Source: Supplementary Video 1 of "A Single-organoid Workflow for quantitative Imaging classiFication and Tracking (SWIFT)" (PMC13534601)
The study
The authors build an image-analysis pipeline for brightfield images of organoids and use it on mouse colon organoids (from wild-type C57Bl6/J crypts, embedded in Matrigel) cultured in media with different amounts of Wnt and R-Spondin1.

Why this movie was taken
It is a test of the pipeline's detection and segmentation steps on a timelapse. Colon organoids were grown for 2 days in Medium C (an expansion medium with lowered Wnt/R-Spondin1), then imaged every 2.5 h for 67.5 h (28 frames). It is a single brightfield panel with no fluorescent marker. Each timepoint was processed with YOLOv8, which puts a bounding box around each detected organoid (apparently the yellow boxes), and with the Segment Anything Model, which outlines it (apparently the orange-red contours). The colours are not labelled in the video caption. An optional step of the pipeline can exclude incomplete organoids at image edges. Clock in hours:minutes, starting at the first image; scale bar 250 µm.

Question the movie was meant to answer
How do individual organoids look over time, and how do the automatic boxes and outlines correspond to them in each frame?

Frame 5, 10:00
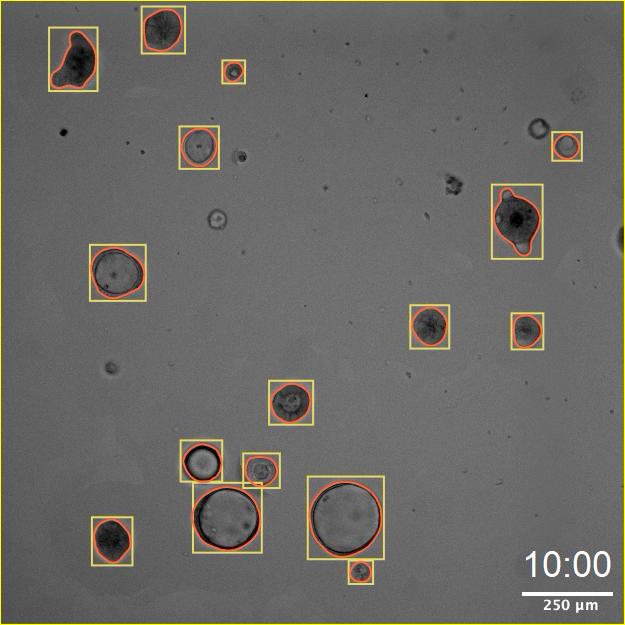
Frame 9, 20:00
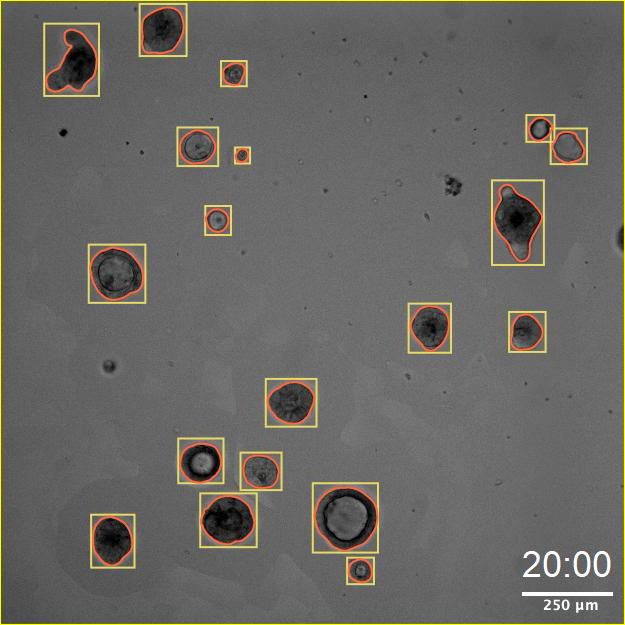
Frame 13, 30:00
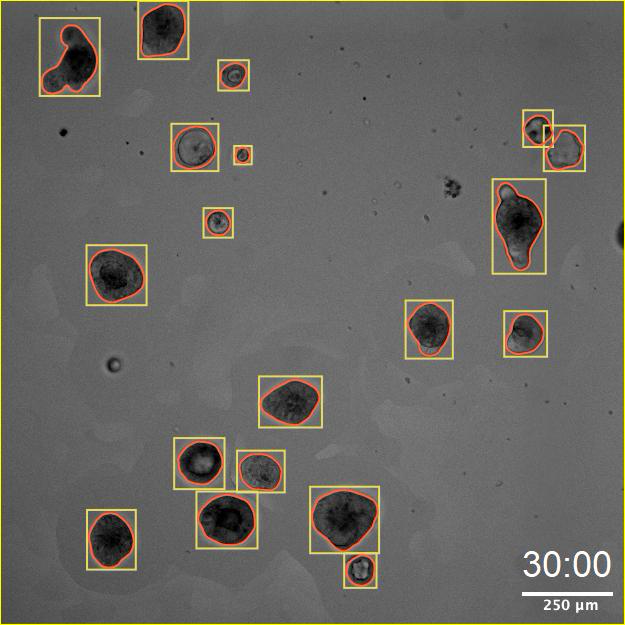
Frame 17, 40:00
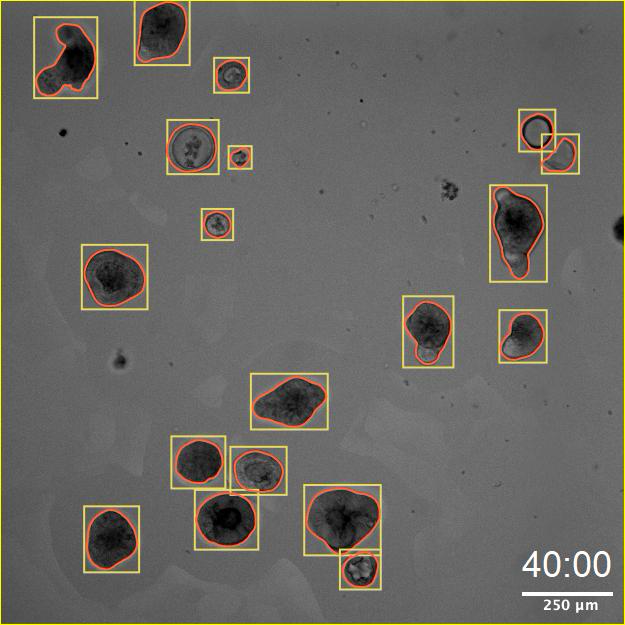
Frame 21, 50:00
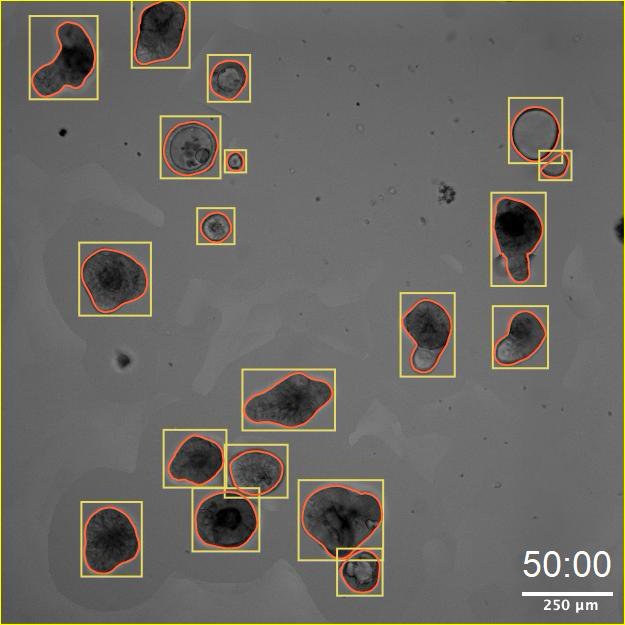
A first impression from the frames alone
Lumen closure precedes folding or budding in four organoids, with very different delays. Seen: the central organoid loses its lumen by about 17:30 and then elongates; the largest closes by 22:30 and then becomes angular and lobed; the left oval closes by about 25:00 but shows a clear bump only near 55:00; the small thick-walled cyst closes by about 40:00, is angular by 47:30 and bears a bump by 57:30. The lower-left cyst closes by 17:30 and never buds. Established: lumen volume loss is reported as a requirement for crypt budding in other intestinal organoids (PMC11999871). Inference: closure may permit shape change without triggering it, since the delay runs from a few hours to about 30 h and one organoid never responds. Rival: closure and budding may both follow organoid age or differentiation.

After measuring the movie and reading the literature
Colon organoids lose visible cavities before changing shape
In one field of mouse colon organoids, four of five that lost their bright central cavity later bulged or lengthened, after gaps of roughly 2 to 30 hours, while the fifth stayed nearly round; the order fits known gut-organoid behaviour, but nothing here tests whether losing the cavity causes or permits budding.

The causal claim cannot be tested here: there is no forced inflation or deflation, no fate marker, no 3D lumen volume and only one field.

What is seen: five named organoids of mouse colon lose a bright cavity, and four of the five later change shape. The largest cyst and its lower-left neighbour shrink by 35% and 39% as their walls thicken. The left oval shrinks by 7%. The central organoid and the thick-walled cyst do not shrink at all. From half-loss of central brightness to the first sustained outline change (8% threshold) the gap is 2.5 h in the largest, 7.5 h in the central and 22.5 h in the left oval and thick-walled ones. The lower-left organoid stays nearly round to the end, apart from slight late deformation against neighbours.

Several measurements narrow this. The largest is already pointed in its first closed frame. In the central organoid the order reverses under a stricter closure criterion. The left oval has a weak corner while still open, and its onset moves from 45 to 60 h with threshold. An open cyst at top right becomes strongly non-round beside a growing neighbour, so open organoids do change shape, although this is a dent and not a bud. Its neighbour shrinks by about 36% without closing or budding. Central brightness also falls in a cyst that stays open but collects debris.

'Closure' is thus partly inferred. Frames are extended-depth projections, the left oval and the non-budder keep a dark inner compartment, a medium C section shows a debris-filled lumen, and the budding section shows open lumens.

The simplest account, as inference, is one maturation programme in which cavity loss and budding are successive signs. Organoids dark from the first frame reach clear irregularity between about 22.5 and 57.5 h, so dark appearance starts no fixed clock, though they may have closed at different times before imaging. A permissive role for deflation is not excluded: none of four clearly open cysts budded. But these may simply be less mature.

The source reports these class transitions in text and Video 2, including the non-budder, and its Supplementary Fig 4 shows similar daily changes, without discussing lumen or delay. Its labels should not be used as event times. Lumen reduction before budding is established, with perturbation, in other mouse intestinal organoids (PMC11999871). What remains is a small single-field colon case with variable gaps and one non-budder.

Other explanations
1. Lumen deflation is mechanically permissive (first reader), about 25%, partly compatible. For: order in 4 of 5; no bud seen in the clearly open cysts measured (top-middle, top-right round, top-right crescent, middle: 0 of 4); PMC11999871 shows early inflation impairs budding elsewhere. Against: 2 of 4 responders show no outline shrinkage and a third only 7%; two strong shrinkers do not bud (exception 39%; top-right round cyst about 36%, which also stays open and was seen for only 10 h after). Outline area is not lumen volume. Untested by perturbation.
2. Optical or filling account: the lumen persists but is hidden by a thick wall or filled with shed dead cells, about 50% for the left oval and exception (not exclusive). For: dark rounded inner compartments persist; medium C section has a debris-filled caspase-positive lumen; budding section has open lumens; frames are extended-depth projections from 50 um z-steps; the top-middle cyst loses core brightness to debris while still open. Against: 35% and 39% area falls are real shrinkage.
3. Contact or crowding, about 10% for the named four: shown possible by the crescent cyst, and plausible for late changes in the lower cluster; not for the isolated central and left organoids.
4. Age or size alone, low: the exception is as large as budding ones at their onset.

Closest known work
Nearest opened: PMC11999871 (passages). Mouse intestinal organoids with crypt and villus regions; lumen volume falls 20-80% from bulged to budded; reduction at onset required for budding; early inflation impairs it; 60% deflation drives fast budding; fate-set mechanics called necessary but not sufficient. Same: cavity loss then budding. Left as new: colon organoids at low Wnt, single-organoid gaps from about 2.5 to over 20 h, and one non-budder. Differs: volumes and perturbations there, brightfield projections here.
PMC12807866 (passages): low pressure plus proliferation gives complex lumens, pancreas.
PMC9388485 (passages): budding organoids versus enterocysts; a possible parallel to the non-budder, untested.
PMC7611267: tried, not readable.
PMC12164025: abstract only, not opened.

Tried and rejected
Mask solidity: too noisy (0.94-0.98 round, about 0.91-0.97 budded); replaced by radial Fourier modes, which detect the obvious mid-right bud (39% final). Core brightness as sole closure measure: rejected, debris lowers it in the open top-middle cyst. An 8-10% onset for small organoids: rejected as noise. Video 2 labels as event times: rejected. Open-versus-closed significance test: not made, because the groups were chosen after viewing and differ in size and wall. 'Open organoids never change shape': rejected, the crescent does. Duplicated frames: excluded.

